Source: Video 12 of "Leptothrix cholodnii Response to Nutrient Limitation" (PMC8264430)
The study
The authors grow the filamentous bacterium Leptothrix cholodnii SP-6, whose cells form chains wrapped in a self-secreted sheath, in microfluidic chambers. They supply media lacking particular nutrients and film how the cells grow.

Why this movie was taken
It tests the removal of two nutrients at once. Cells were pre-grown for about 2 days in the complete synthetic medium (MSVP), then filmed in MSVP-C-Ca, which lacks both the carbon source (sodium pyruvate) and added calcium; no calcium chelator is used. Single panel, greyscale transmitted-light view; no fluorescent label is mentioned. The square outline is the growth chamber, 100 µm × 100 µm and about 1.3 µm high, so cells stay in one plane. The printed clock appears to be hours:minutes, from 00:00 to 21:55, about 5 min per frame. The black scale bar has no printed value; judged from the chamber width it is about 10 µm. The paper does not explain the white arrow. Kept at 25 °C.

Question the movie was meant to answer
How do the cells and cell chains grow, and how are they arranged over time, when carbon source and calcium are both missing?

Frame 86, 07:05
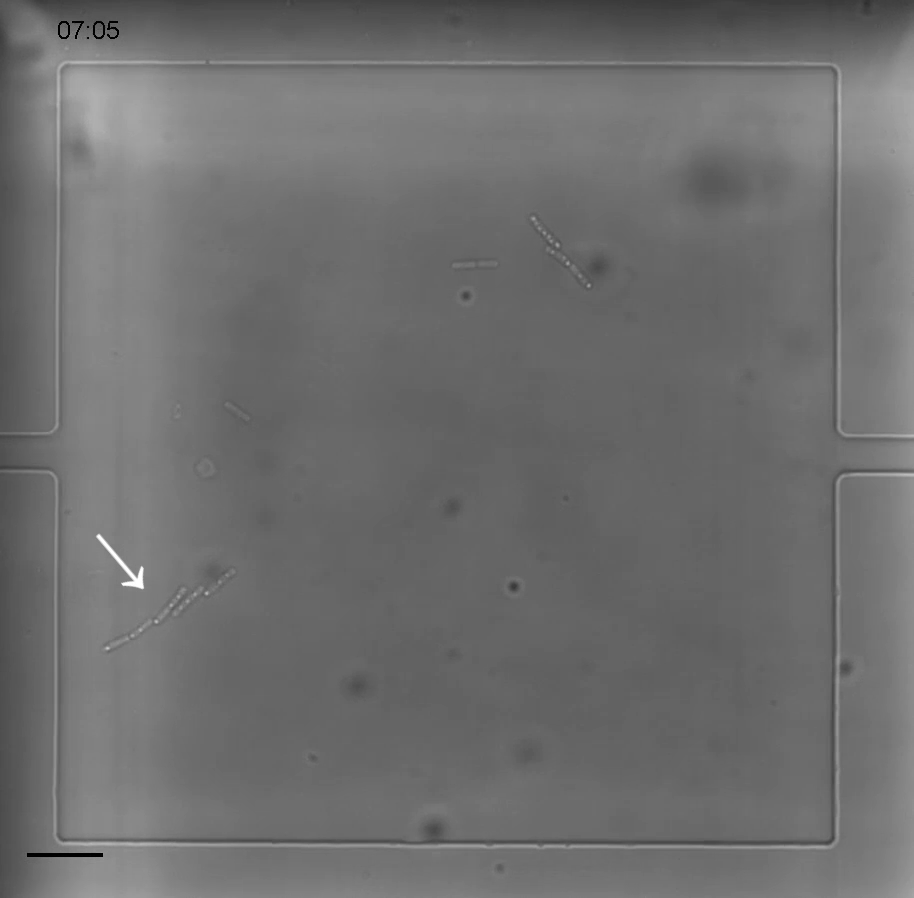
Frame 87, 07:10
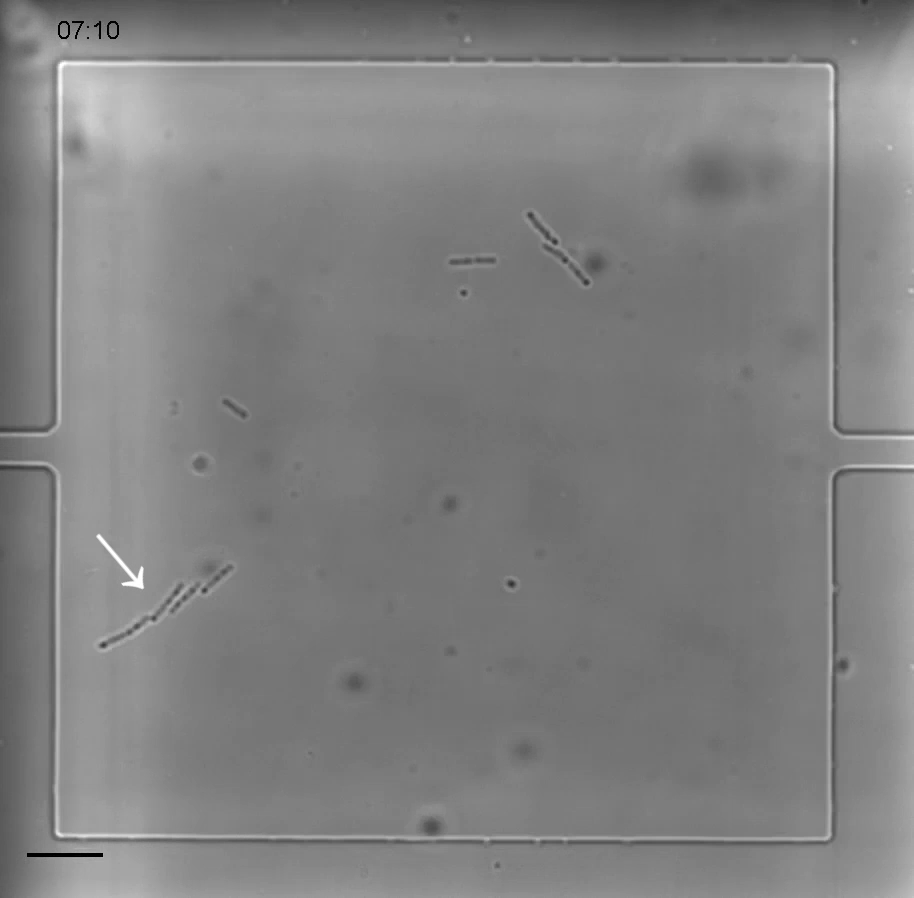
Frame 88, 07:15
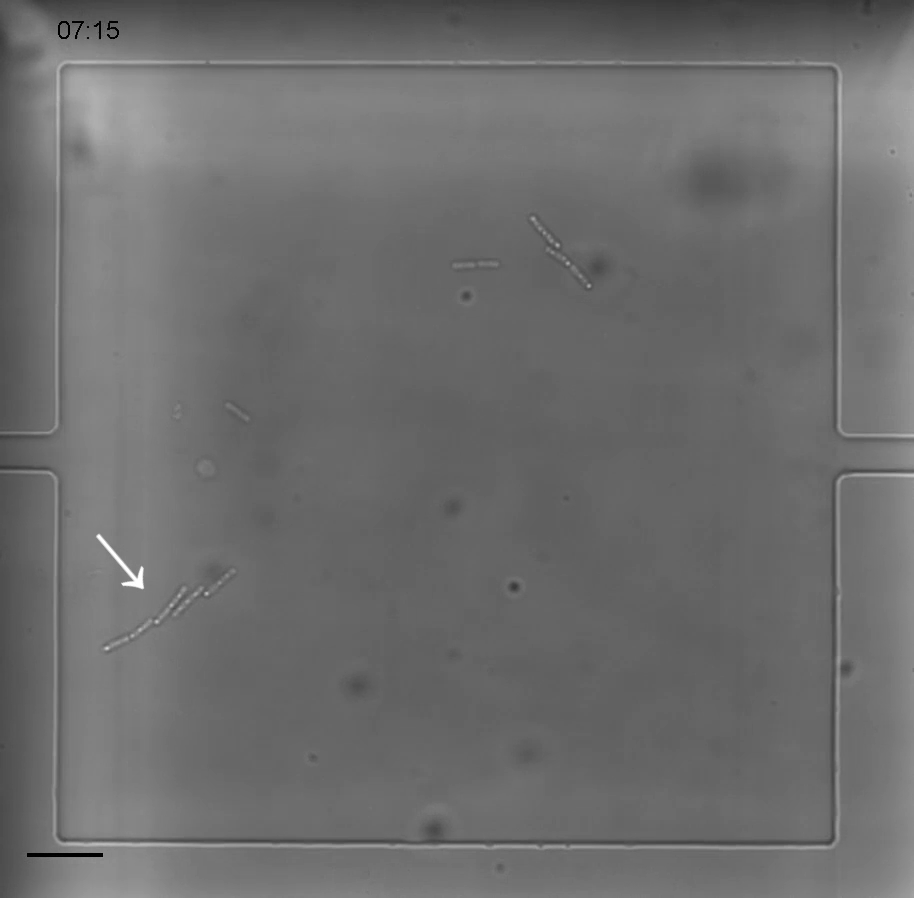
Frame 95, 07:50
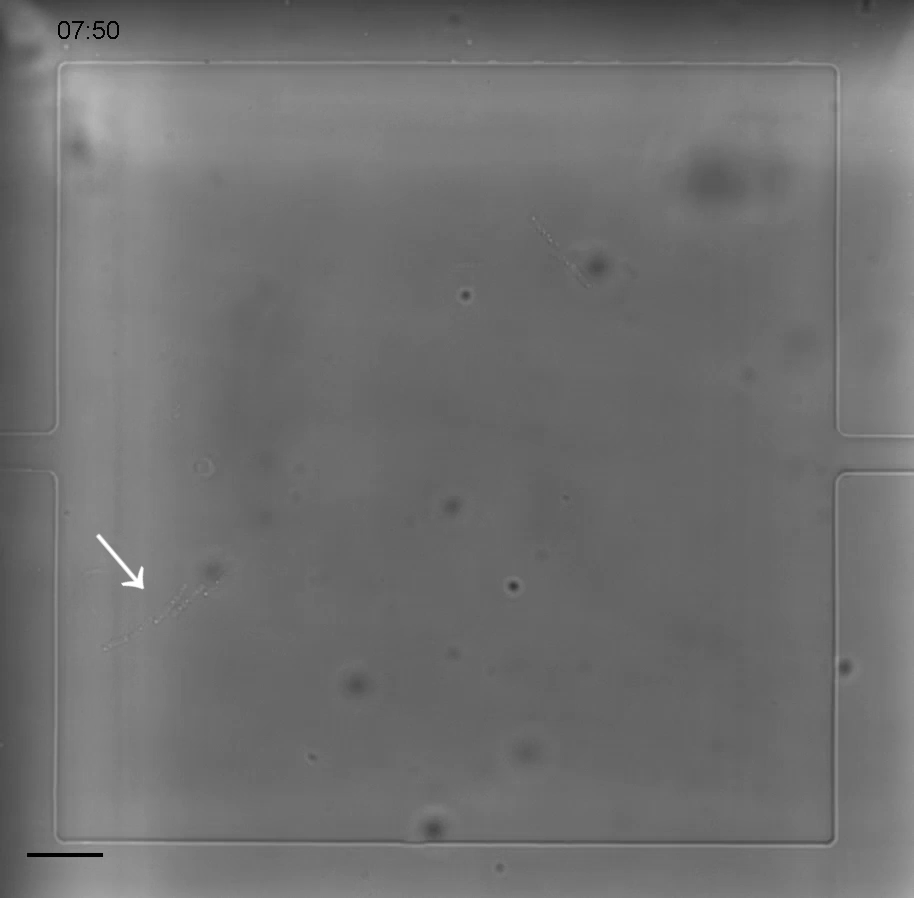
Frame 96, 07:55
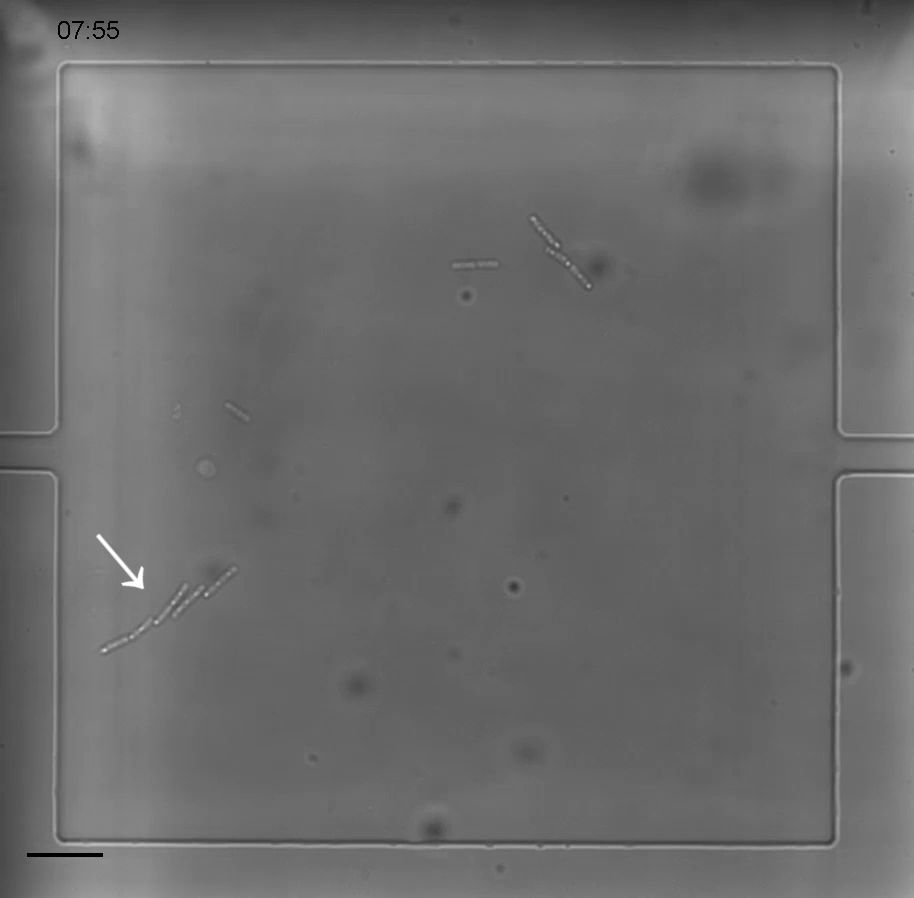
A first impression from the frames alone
One lineage of four keeps growing exponentially for 22 h without supplied carbon, and its late rate does not decay. Frames: the arrowed lineage's summed length goes from about 11 µm at the start to 31 µm at 10:30, 50 µm at 18:10 and 65 µm at 21:55. From those values the rate is near 10% per hour up to 10:30, then about 6-7% per hour in both later intervals. The other three filaments or rods stop within about 4-6 h. Inference: a finite reserve diluted about sixfold should give a falling rate, so the late plateau suggests the cells draw on an outside source (leftover pyruvate, organic medium components, material leached from the device) that only this lineage can use. A heritable metabolic or genetic variant, or a lineage-wide lag difference after the medium switch, would also fit. Cells getting longer but thinner or less dense cannot be excluded.

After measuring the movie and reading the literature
One bacterial family outgrows three stalled neighbours without carbon
In one chamber fed medium lacking added carbon and calcium, one of four bacterial lineages grew sixfold in 22 hours while the other three stopped within about 6 hours, but its growth slowed with time, and the source paper already plots continued growth in this medium.

Leptothrix cells were moved to medium without pyruvate or added calcium. Does one lineage have a private way to keep growing? The tests that would show it (isotope-labelled carbon, washed medium, dry mass, recovery of the lineage) cannot be run on these movies, and the premise of a steady late rate failed.

What is seen: 1 of 4 lineages in one chamber grows from 11.5 to 68.8 µm in 21.5 h. Two rods lengthen by about a third and a quarter in 3-4 h, then stay constant for about 17 h. A second granular chain stops by about 6 h, and two of its cells fade to ghosts. The constant rods exclude drift, scale and focus as the cause of the contrast.

The grower slows. Its rate is near 0.11/h from about 2 to 8 h and near 0.06/h at the end, and a slowing curve fits far better than an exponential. Taken alone, the last eight hours are close to steady, which is what the first reader noticed. At least one of its cells, the left tip, stops at about 14 h, which argues against a trait shared by the whole lineage.

Growing in this medium is not special. The paper's Figure 4 is this chain, and Figure 3C averages three filaments reaching about 7.5-fold by 20 h, without visible slowing, which counts against a general slowing. In medium lacking only carbon, a rod grew fourfold in 29 h. E. coli, by contrast, stops at once when carbon is removed.

The paper does not mention the other three lineages. I therefore checked a second preparation in the same medium, the dish movie. Of three isolated rods that could be measured, two lengthened 1.6 and 2.1 times with slowing and one stopped by 2 h. That repeats unequal stopping, but on three coarse objects, and none approaches sixfold growth. I saw no such stalling among the few focused lineages in movies of complete, carbon-free or calcium-free medium. Figure 5 shows only separate short cells.

The narrow conclusion is that, in this chamber, lineages stop at different times and the authors' example is the one that lasted. Why is untested: reserves, trace carbon and damage from calcium loss all remain open. Thinning of about 20% does not cancel the growth. The bright granules do not predict the outcome, since the stalled pair was granular too. The next step is to count growing, stalled and lysed lineages over many chambers, with and without calcium.

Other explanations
1. Outside carbon that only this lineage can use (first reader). For: sixfold growth; late rate near steady. Against: rate fell by about half; other filaments grow in MSVP-C-Ca (Fig. 3C, n = 3) and MSVP-C, so the ability is not private. Needs isotope or washed-medium tests, not possible here. About 7%. 
2. Heritable variant, or lag difference. For: 1 of 4. Against: one cell of the lineage stops; all four began growing at once, so they differ in stopping, not lag. Needs recovery and re-test. About 5%. 
3. Stalled cells are the abnormal ones, damaged by calcium loss or handling. For: two ghosts in the pair; no stalling seen in focused MSVP-C lineages. Against: both rods stay intact for about 18 h; MSVP-Ca lineages, also without calcium, did not stall. About 35%; compatible with the best explanation, so these numbers are not exclusive. 
4. Position or local supply. For: the grower is near the left channel. Against: rod 2 is at a roughly similar distance and stalled. Not quantified further. About 8%. 
5. Length without mass. A 20% thinning would leave roughly fourfold volume, so it does not remove the growth; dry mass untested. 
6. Artefact. Excluded for the contrast by the flat rods.

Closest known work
Nearest opened: PMC8264430 (source): same lineage, same medium, continued growth plotted. What is left as new is only that 3 of 4 lineages in that chamber stalled and that the shown one slowed. PMC13639054 (opened passages): E. coli in microfluidics all stop at once on carbon removal and almost all stay alive; opposite in growth and in uniformity. Not opened, abstract openings only: PMC8754142, starved cultures split into quiescent and nonquiescent cells, same kind of mixed outcome, other system; PMC4380363, Pseudovibrio growing on trace dissolved carbon; PMC9502362, Rhodococcus growing with no added carbon.

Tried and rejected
First automated length script jumped at septa; discarded. A rewrite returned nothing. The third version detects both known growth and stasis. Skeleton totals carry spurs and false ridges, so only the trend is used. First crops for the pair and small rod missed them. In the dish movie, 10 of 13 marked objects were upright, clustered, merging or lost, so their lengths were not used. Hand tracing has about 2 px endpoint error, and late frames are crowded.

